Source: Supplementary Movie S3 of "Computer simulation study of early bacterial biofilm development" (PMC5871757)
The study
The authors build an individual-cell computer model of the first stages of biofilm formation, in which rod-shaped particles elongate, divide and diffuse on a flat surface, and compare it with microscope images of the Gram-negative bacterium Pseudomonas putida. They use a wild-type strain (KT2442) and a fleQ deletion mutant, with or without the polymer dextran sulfate, which raises the viscosity of the medium.

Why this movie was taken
It is one of a set of four that follow individual cells of the two strains with and without dextran sulfate. This one is wild-type KT2442 without dextran sulfate. Cells were left only five minutes to attach to the bottom of a polystyrene well, under LB medium at room temperature. Single panel, phase contrast, 40X objective, inverted microscope, no fluorescent marker. 61 frames; the related figure compares positions at 0 and 10 minutes, so frames are probably about 10 s apart (interval not stated). No printed clock or scale bar; scale not given.

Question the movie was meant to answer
How, if at all, do the positions of individual surface-associated cells change over the recording?

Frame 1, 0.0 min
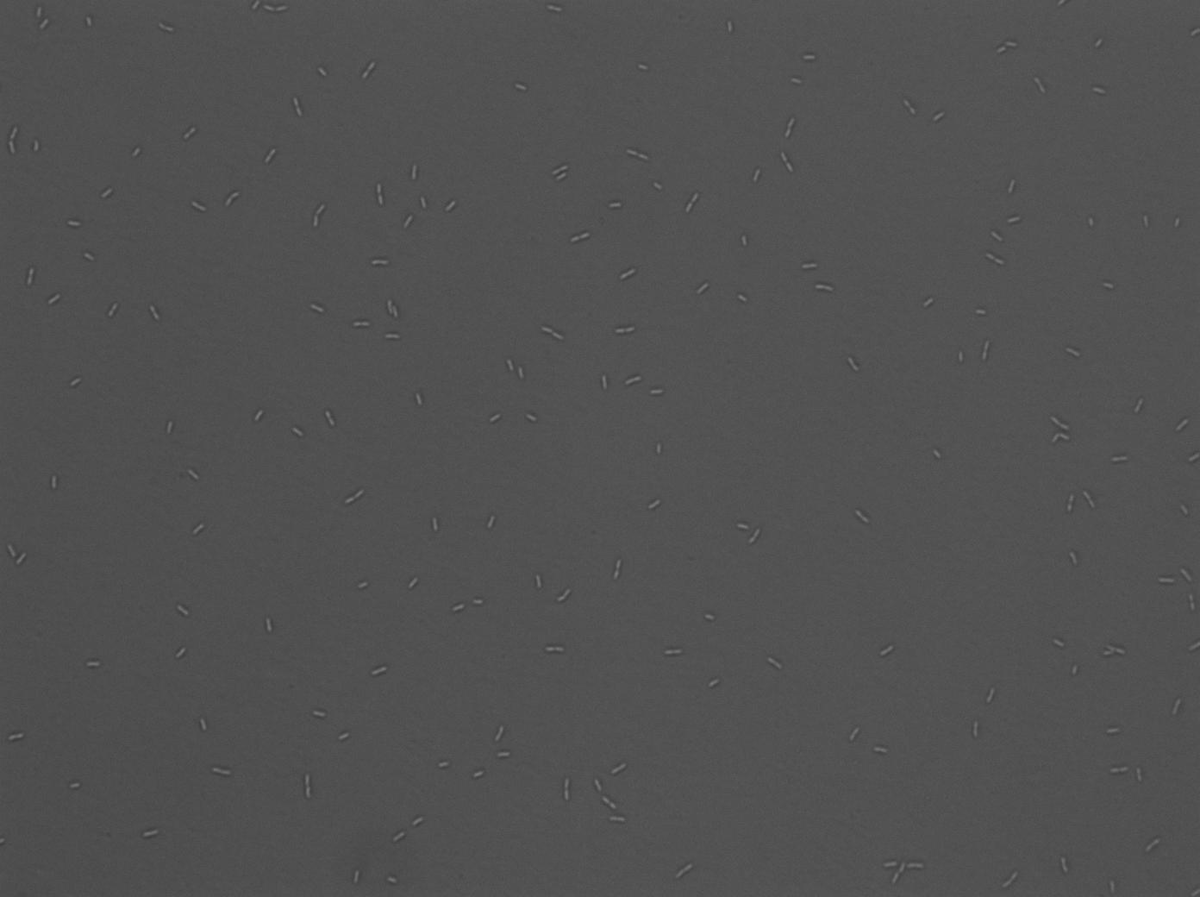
The system is a sparse founding population of wild-type *Pseudomonas putida* that has just moved from liquid onto polystyrene, the first step of a biofilm. Each cell is a Gram-negative rod that grows by elongating and splits at its middle. From other work, this species swims with a tuft of flagella at one pole and holds to surfaces largely through the large adhesin LapA. Early contact is often weak and reversible, so a cell may jiggle, pivot about one anchored pole, slide or leave before it is firmly bound. FleQ, present here, controls flagellar genes and also influences matrix and adhesion genes. Without dextran sulfate, the medium adds no extra viscous drag, so this strain is the baseline for asking whether surface-associated cells diffuse, swim or stay put.

After only five minutes of attachment, the cells are mostly well separated and point in all directions, with no microcolonies. Most show their full length in focus, so they lie flat near the surface; the shortest may be newborn or tilted. Many longer rods are pinched or kinked at the middle, and some form end-to-end or V-shaped pairs, probably dividing cells and recent sisters that arrived together. A single frame cannot show how tightly any of them is held.

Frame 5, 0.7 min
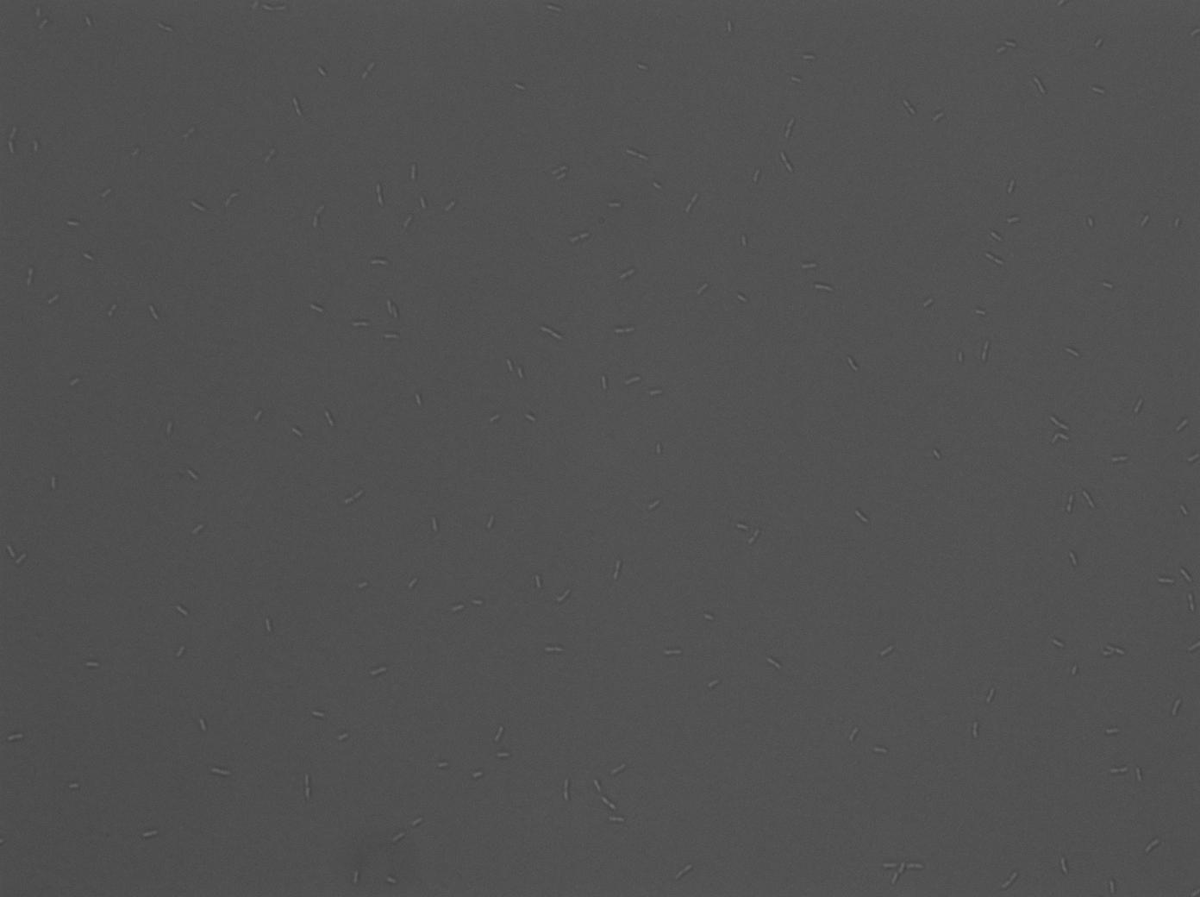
Nearly all the founding cells are already held firmly enough to resist thermal motion: over these 40 seconds they keep both their positions and their angles, including the close pairs and V-shaped groups. A free rod this size in unthickened medium would probably drift a few cell lengths in that time and lose its orientation within seconds. A fixed angle therefore suggests contact along the cell's side or at several points, because a cell tethered only by one pole would swing. LapA is a likely holdfast, though nothing here labels it.

Two short rods are exceptions. One near the upper right edge turns by about 50 degrees between 0.0 and 0.3 min, passing through an intermediate angle, and then keeps the new angle while its middle stays in place, as if first anchored at one point. Another at the lower left rocks by about 10 degrees either way without settling. No cell arrives or leaves, and growth would be too small to see. The cells' general fading is focus drift, not detachment.

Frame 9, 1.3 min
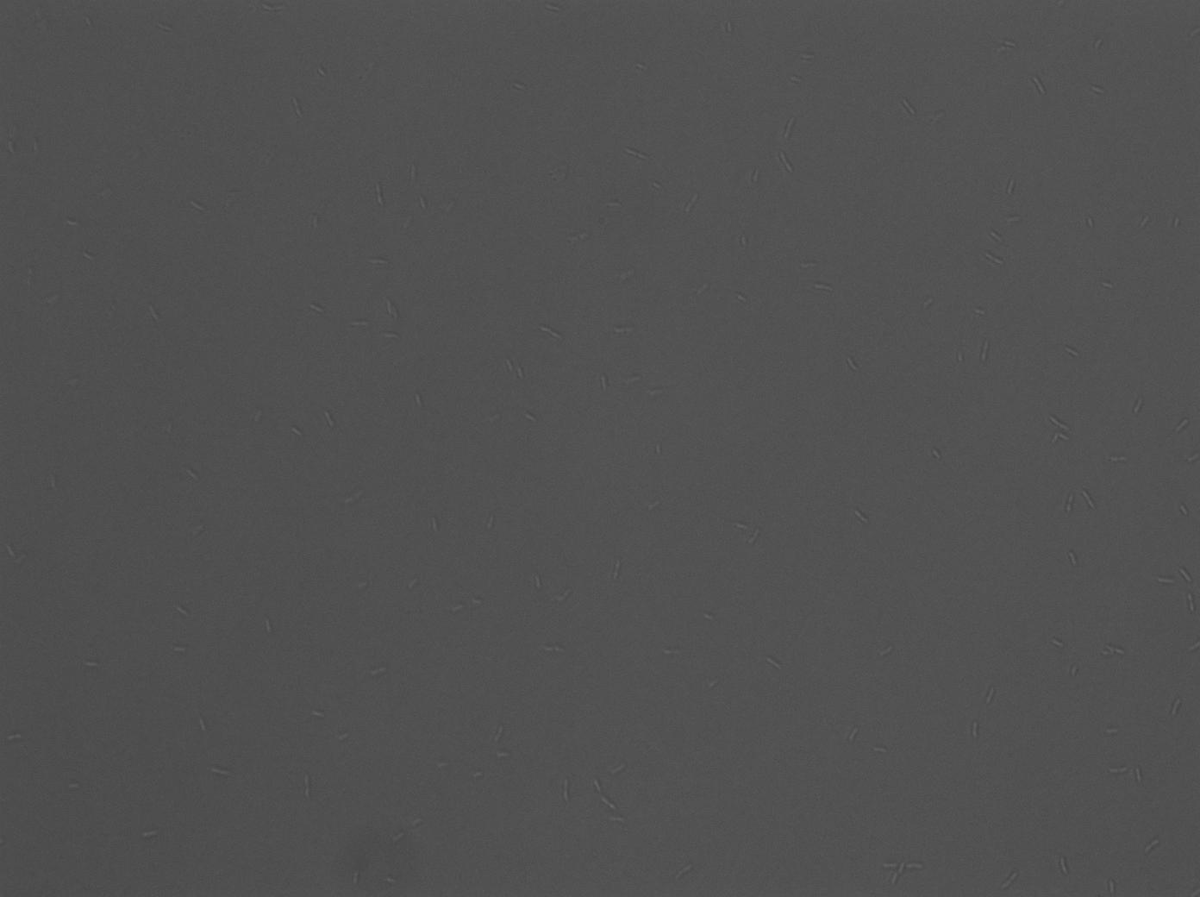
The attached population remains essentially immobile, extending the hold to about 80 seconds: nearly every rod that can still be followed keeps its place and angle, including the V-shaped and crossed groups near the right edge. Sister-like pairs neither separate nor realign, so each member is probably bound to the plastic itself.

The short rod at the lower left that was rocking is clearly less secure. It swings by about 60 degrees between 0.7 and 1.0 min, from steep to nearly level, and then stays level. Its middle shifts by roughly a quarter of its length, so the anchor probably lies nearer one end. Thermal motion or a turning flagellum, which cannot be seen here, could drive such a swing; settling at the new angle suggests that further contacts formed. Neighbours at similar slants did not turn, so this is the cell and not the focus.

No cell clearly swims through or divides. Growth over 40 seconds would probably be only one or two percent of cell length. Focus keeps drifting, and the rods that fade out, mostly toward the upper left, do so at fixed sites.

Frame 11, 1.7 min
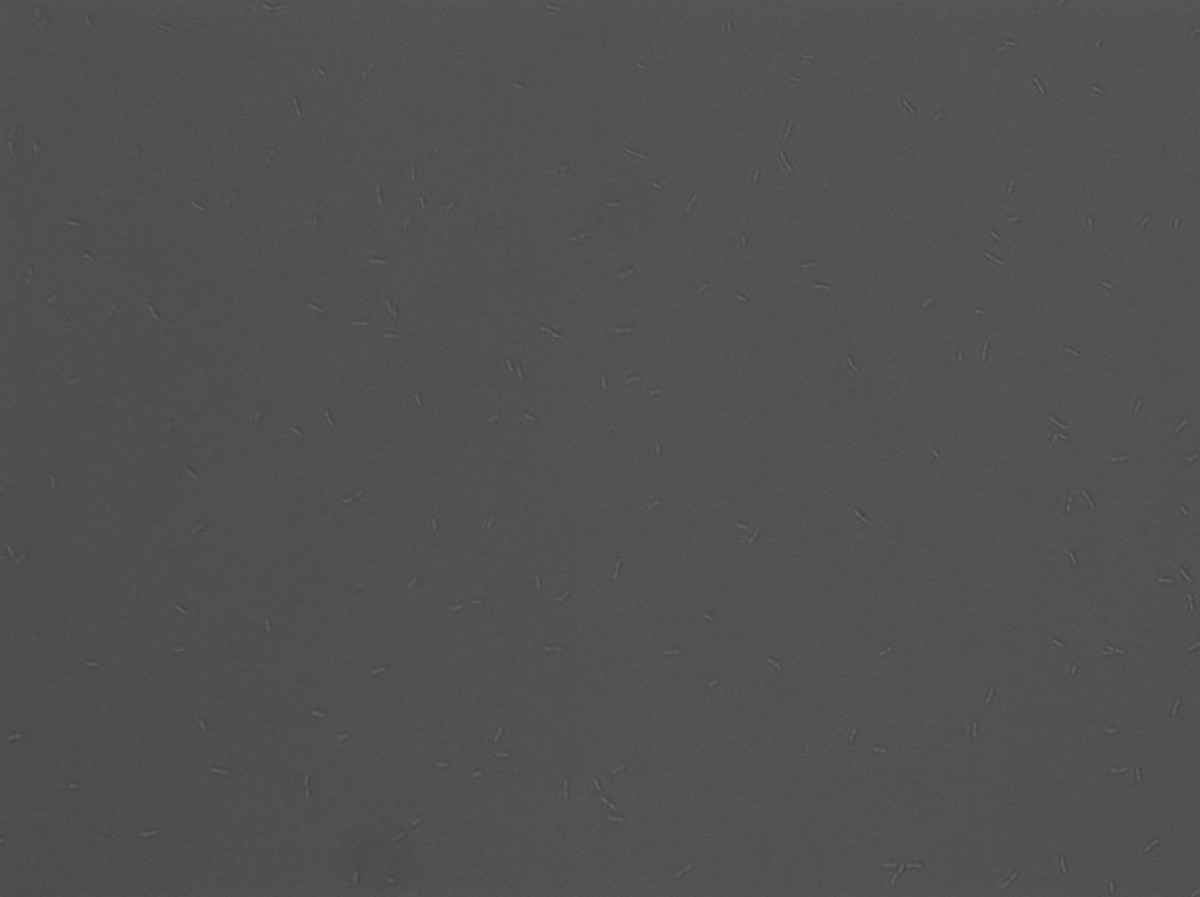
The founding cells stay locked to the plastic, extending the hold to about 100 seconds: the rods that can be followed from 1.3 min keep both position and angle, including the V-shaped groups near the right edge and the small cluster right of centre. Most of the short rods, which have the least side wall to bind with, also stay in place, so firm attachment is not limited to long or dividing cells. The short rod at the lower left that swung earlier still lies nearly level.

Several rods in the upper left that had faded now show clearly again at the same sites and angles. This supports the earlier caution that they had gone out of focus rather than detached. The faint rod beside another at the left edge is not a new arrival: both arms of that V-shaped pair were there at 0.0 min.

No cell clearly leaves or divides. Any flagella still turning are evidently too weak to overcome the adhesion, which is probably LapA-based. So far, unthickened medium alone has not set these cells diffusing.

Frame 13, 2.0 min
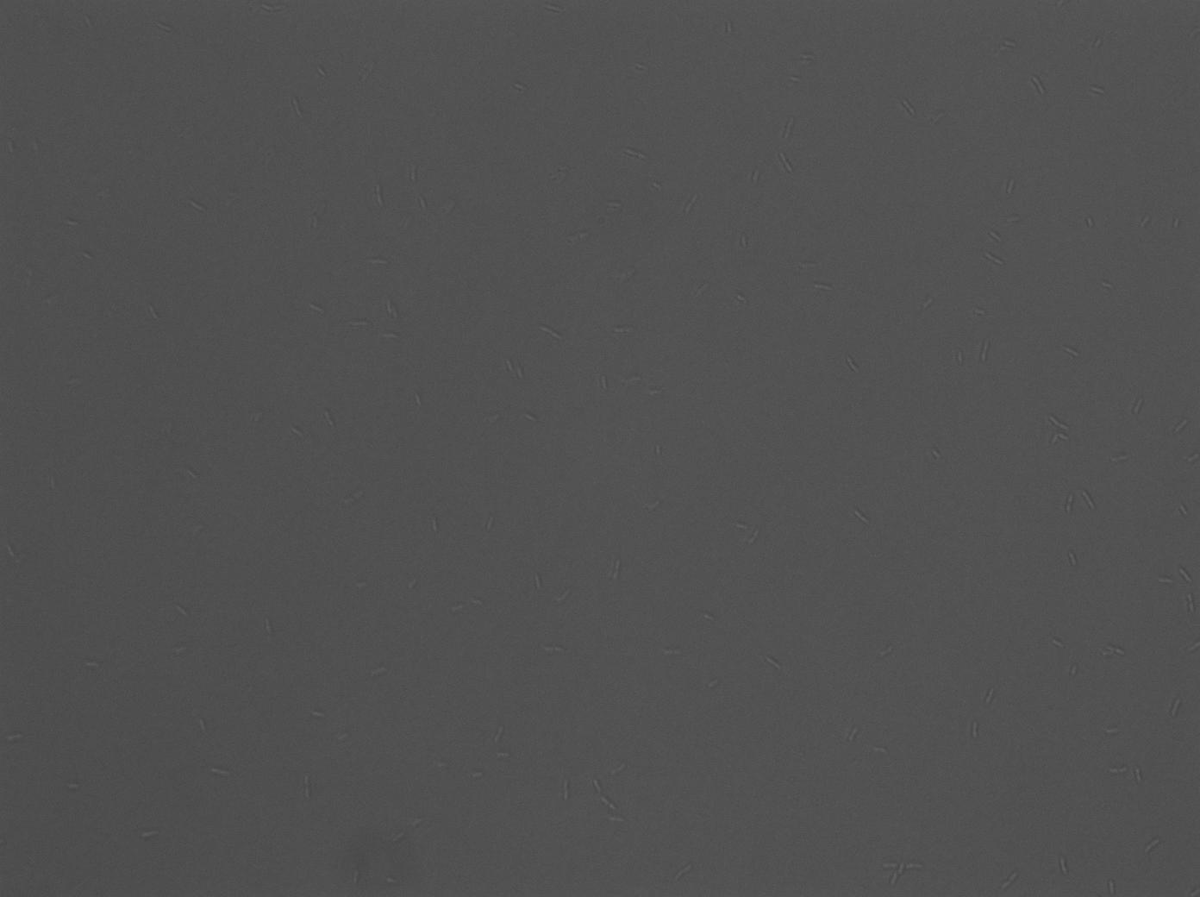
The attached *P. putida* did not visibly rearrange, so the hold now lasts about two minutes. Rods that can be followed keep their positions and angles, including isolated cells near the centre, the neighbouring pair just below them and the crowded groups near the right edge. Binding in a cluster is therefore not needed for immobility: lone cells are held just as well, which points to each cell's own contact with the plastic, probably through LapA, rather than support from neighbours or matrix.

The loosely anchored short rod at the lower left also holds its nearly level angle, so its new position has lasted about a minute. Some short, nearly level rods below centre seem to tilt slightly, but many rods at that slant change together, so this is focus and not a pivot.

Many cells, especially on the left, have lost contrast together at fixed sites. Defocus explains this better than simultaneous release. No arrival, departure, swimming or division is clear.

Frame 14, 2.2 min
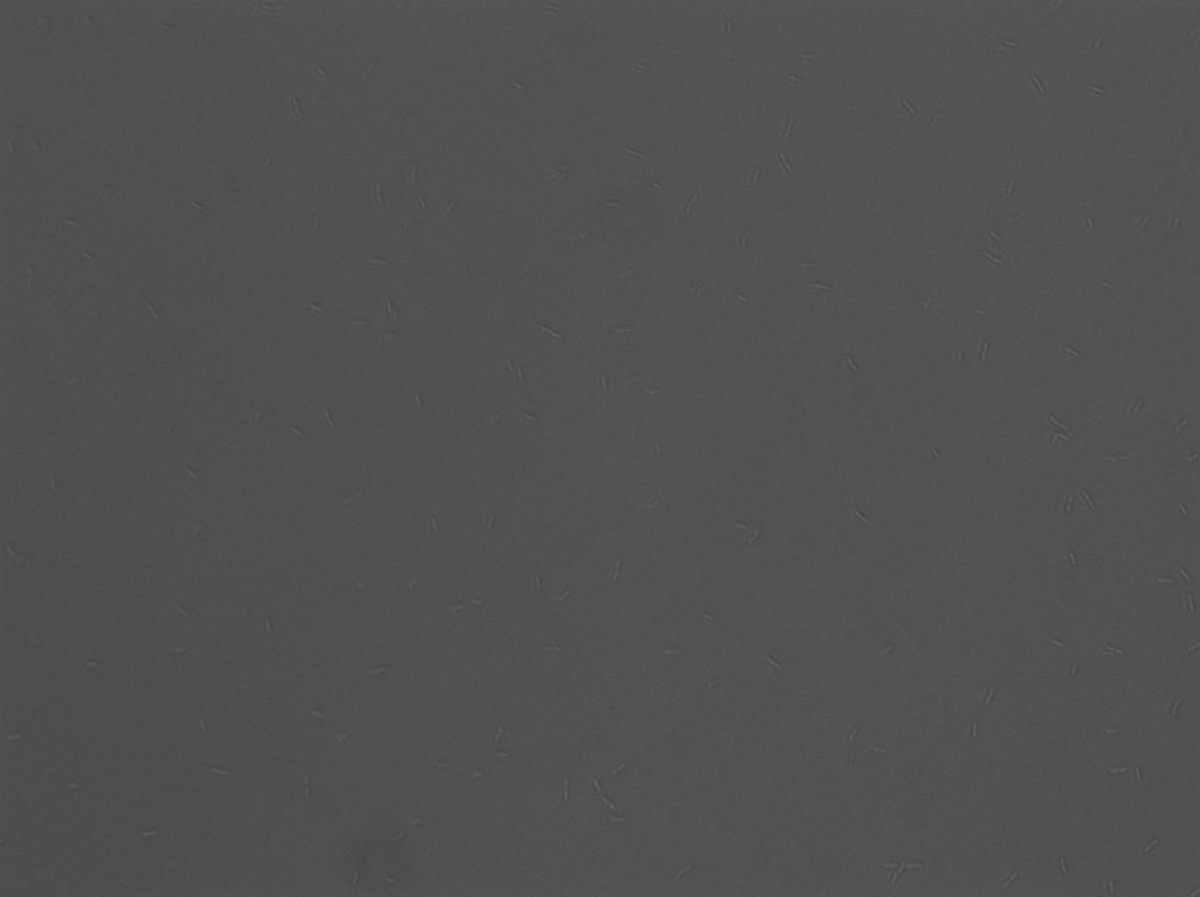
The founding *P. putida* cells did not visibly rearrange over these roughly 10 seconds. On the right side of the field, where most rods can be matched one to one, each keeps its position and angle, including the lone short rods, the V-shaped pair and the crossed group near the right edge. Ten seconds would probably be long enough for an unbound rod this size to turn through a large angle, so the unchanged angles again point to contact at more than one spot, probably through LapA.

The short rod at the lower left that swung around 0.8 min is still nearly level. Several other rods have dimmed without moving, which fits focus drift better than cells lifting off. No arrival, departure, swimming or division is clear.

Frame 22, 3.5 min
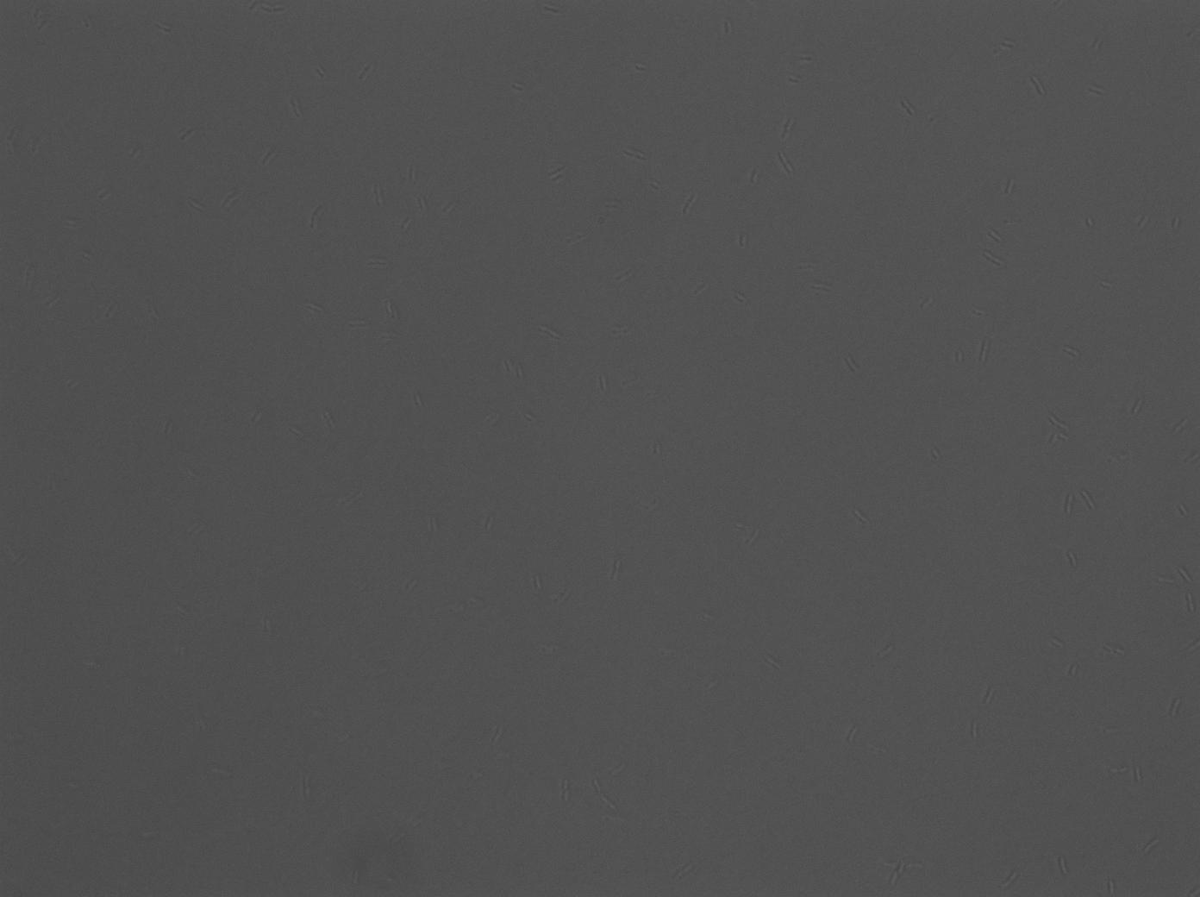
One founding *P. putida* cell swings again while the rest stay fixed to the plastic, so the hold of the population now reaches about 3.5 minutes. The short rod at the lower left, nearly level since 1.0 min, turns by more than 60 degrees at about 2.3 min and reaches a nearly upright angle by 2.7 min, which it then keeps. Two large turns at one site, each followed by a rest, fit a cell on a small anchor near one end that is repeatedly caught by new contacts; thermal kicks or a flagellum could drive the turns.

Over the same 80 seconds, the other rods keep their places and angles: the lone short and long rods right of centre, and the V-shaped pair and crossed group near the right edge. Their displacement does not build up with time, as it would if they were diffusing along the surface. That fits multi-point adhesion, probably through LapA.

Several rods in the upper left have become clear while others there and along the bottom have faded. All sit at sites occupied from the start, so a focus-related optical change explains this and not arrivals and departures. No swimming or completed division is clear.

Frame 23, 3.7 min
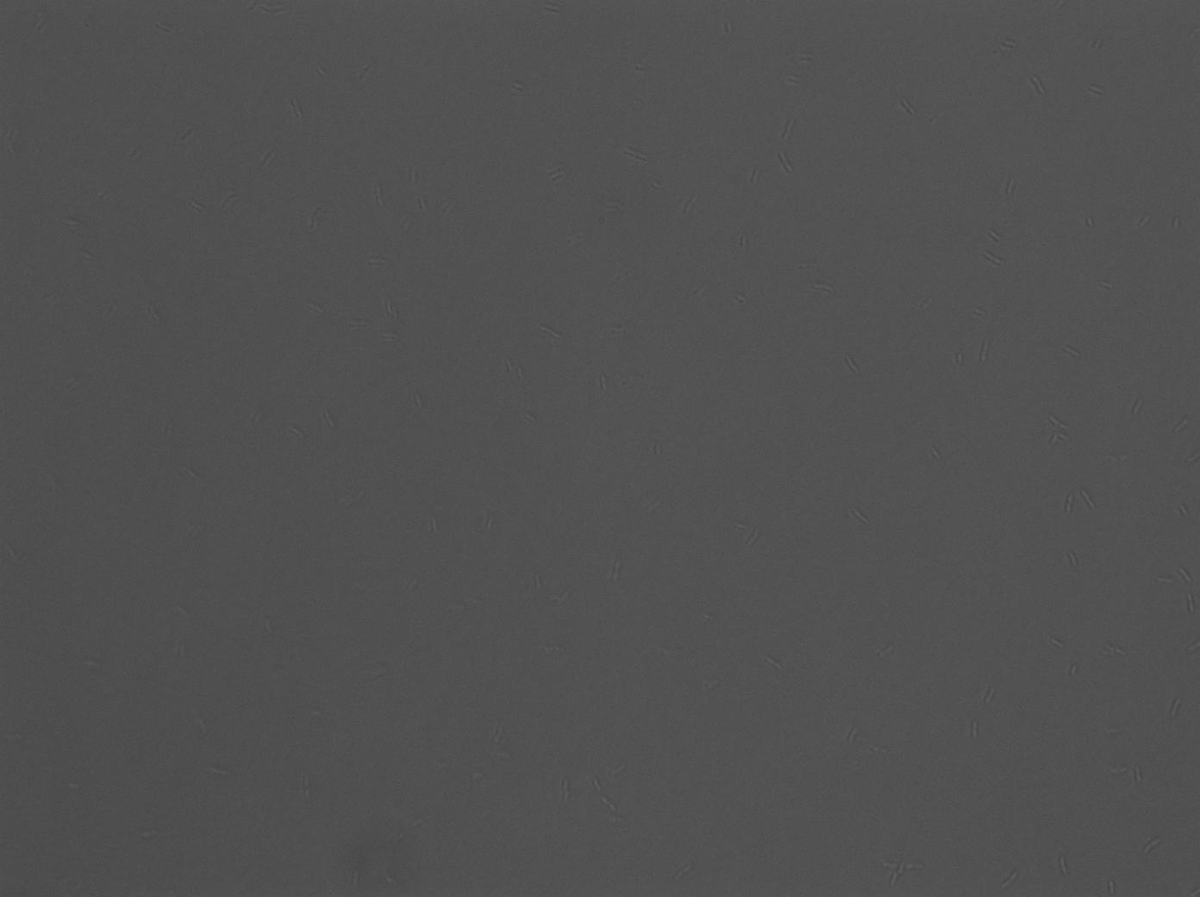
The attached *P. putida* did not visibly move over these roughly 10 seconds. Matched rods keep their places and angles, including the long and short lone cells around the centre, the touching pair right of centre, and the V-shaped pair and crossed group near the right edge. The interval is too short to reveal slow creep or growth, but it again argues against free rotation and fits multi-point adhesion, probably through LapA.

In the upper left, several rods that slant one way have dimmed while some slanting the other way have sharpened, all at fixed sites. This orientation-dependent contrast strengthens the optical explanation given at 3.5 min: cells are not trading places on the surface. A few faint rods along the left and bottom now read more clearly, at sites that were already occupied at the start, so they are not new arrivals. No swimming, departure or division is clear.

